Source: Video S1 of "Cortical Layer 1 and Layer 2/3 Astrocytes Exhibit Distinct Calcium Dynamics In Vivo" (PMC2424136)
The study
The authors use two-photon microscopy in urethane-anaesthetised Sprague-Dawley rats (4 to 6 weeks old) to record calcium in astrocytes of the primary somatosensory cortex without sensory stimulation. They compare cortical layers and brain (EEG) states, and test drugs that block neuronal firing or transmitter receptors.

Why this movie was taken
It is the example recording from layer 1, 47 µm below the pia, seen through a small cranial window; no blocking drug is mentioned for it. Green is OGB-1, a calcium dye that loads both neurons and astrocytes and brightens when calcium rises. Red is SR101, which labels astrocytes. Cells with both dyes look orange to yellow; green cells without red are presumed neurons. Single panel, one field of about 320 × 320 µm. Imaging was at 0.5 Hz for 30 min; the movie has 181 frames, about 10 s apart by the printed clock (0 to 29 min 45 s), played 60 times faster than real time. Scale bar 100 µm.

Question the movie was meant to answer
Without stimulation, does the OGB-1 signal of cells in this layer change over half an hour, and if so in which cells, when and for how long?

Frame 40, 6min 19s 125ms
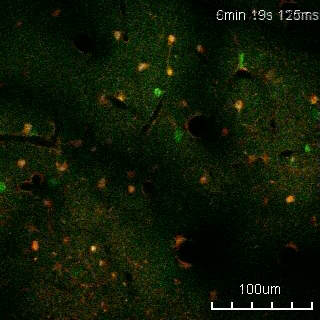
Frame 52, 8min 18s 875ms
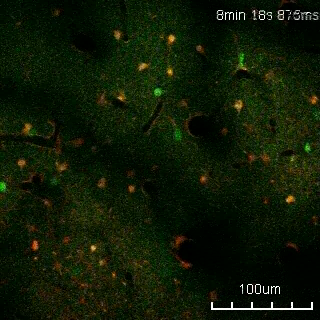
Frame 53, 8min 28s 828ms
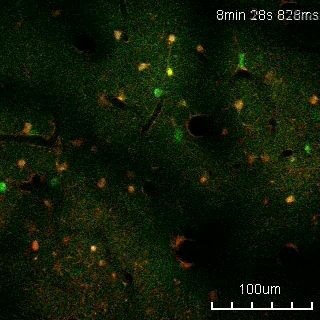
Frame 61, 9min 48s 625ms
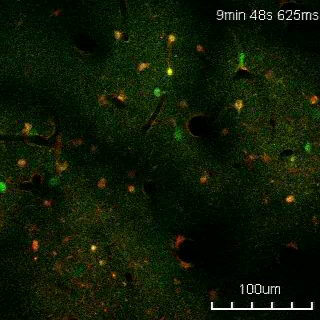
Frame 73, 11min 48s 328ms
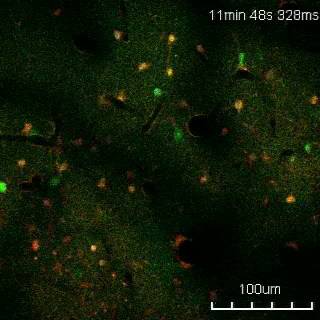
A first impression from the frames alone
Two-step local recruitment: two astrocytes rise, then three more within about 40 µm rise together about 40 s later. Seen: the lower joined soma and a dim neighbour rise in one 10 s step at 8 min 28 s. The upper partner, the soma near the interneuron and a vessel-side cell then rise together at 9 min 8 s, while distant cells stay quiet. Established elsewhere: astrocyte calcium waves usually travel tens of µm in seconds. Inference: a 40 s gap with a synchronous second step is too slow for a simple wave. It fits a delayed local signal, such as slow transmitter or ATP build-up or a second burst of local input, reaching several cells at once. It happened clearly only once.

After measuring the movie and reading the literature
Neighbouring astrocytes join a calcium rise in steps
In an anaesthetised rat's cortex, one astrocyte, the fine tissue around it and one neighbour brightened together, and about 40 seconds later three other nearby astrocytes peaked in the same 10-second frame, once in half an hour.

What the claim cannot show comes first. It happened once: one of three surges of the leading cell was followed by the group, and the upper cell's surges at other times recruited none of the others. The 10 s frames hide onset order, and no drug was given, so cause and mechanism are untested.

The event itself is real. One layer 1 astrocyte (L, the lower of two joined by a strand) jumped to 1.6 times its resting green signal in one frame at 8 min 28 s and stayed up for over two minutes; a dim neighbour 35 µm away rose with it. Forty seconds later three more cells 27-38 µm from L peaked in one frame. At that frame 4 of 6 SR101 spots at 20-45 µm reached z 3 and 0 of 114 farther spots did. Drift is below half a pixel.

Two details change the first reader's picture. L did not rise alone: diffuse signal, probably fine processes, lit up around it to about 20-25 µm, faintly to 40 µm, and ended by frame 62 while the soma was still bright, so it is not optical spill. And the three later cells were all slightly up in the first-step frame (z 2.0-2.6), though not clearly in the frames between. The gap is between clear peaks; it is not shown to be silent.

Is it more than coincidence? Shuffling the three traces gives p 0.0002-0.0006 within L's plateau and 0.004-0.011 anywhere, but the cells were chosen afterwards. In a field-wide search the six-frame clustering gives p from below 0.001 to 0.08 and the same-frame triple holds only at the loosest threshold.

The layer 2/3 movie has no same-frame triple, but it has a looser local sequence: one cell steps up at 17.7 min, two at 53 and 65 µm rise weakly, and one at 47 µm creeps up and surges about 80 s later, while four sampled cells beyond 80 µm stay flat. I missed it at first because I masked the top rows.

The authors plot L and its partner (Figs 1A, 2A) and the second movie's sequence (Fig S1), and say correlated surges occur sporadically among closer pairs. They do not describe order or halo. Hirase 2004 reported occasional visible propagation and correlations over 10-100 s in rat cortex.

My reading: a sporadic, loosely timed local bout of a known kind, with chance the main rival. A delayed chemical second step is possible but less likely.

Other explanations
1. Chance overlap of independent surges (about 22%). For: U is the busiest cell (7 onsets), A has 4, U-A pair p 0.29, only 1 of 3 L surges followed. Against: targeted p 0.0002-0.011, clustering window, 0 of 114 far spots, S2 bout.
2. A delayed signal from L (ATP, IP3 through gap junctions) acting after 40 s (about 8%). For: order and distances; minutes-long network responses in a check. Against: faint rises already at f53; L's other surges recruit nobody; U's delay cell in S2 creeps up rather than waits; PPADS, MPEP, atropine, TTX leave the percentage of active astrocytes unchanged (Fig 8; synchrony under drugs not shown).
3. Common input or brain-state burst at f57 (about 4%). For: 4% neuropil rise. Against: ten frames rose more, the rise is field-wide, presumed interneuron flat.
4. Artefact of focus, drift or laser (about 1%). Against: no drift, other bright cells flat; both main traces match the published 2 s traces.

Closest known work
PMC2424136 (source, opened): same cells; sporadic local synchrony and closer synchronous pairs reported; lagged multi-cell order not described.
Nearest other: PMC387267 (opened at passages), Hirase 2004, rat cortex in vivo. Same: visible propagation of synchronous activity in individual experiments, cross-correlogram peaks 10-100 s wide. Differs: juvenile rats, Fluo-4, strong coordination of pairs within 50 µm only under bicuculline. Left as new: one worked example of the order within a group plus a halo that ends before the soma.
PMC11062919 (opened at passages): transmitter pulse on one astrocyte raises neighbours' activity for minutes, helped by Cx43; evoked.
PMC4632942 (opened at passages): spot-like domains within astrocytes; not multi-cell recruitment.
PMC5640625 (abstract only): gap-junction and ATP waves in culture.

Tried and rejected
Drift, repeats or field brightening as cause: rejected. Soma blur as cause of the halo: rejected. A fresh local halo expansion at f57: rings rise about as much as the far field, not established. Red as an independent control: unusable. Same group after other L or U surges: none. Sustained pre-rise of U, A, UR over f53-56: not established. Left-edge green cell at f53: slow drift at the frame edge, uninformative. My first claim that Video S2 has no local group: withdrawn. ROI-size dependence: none important.

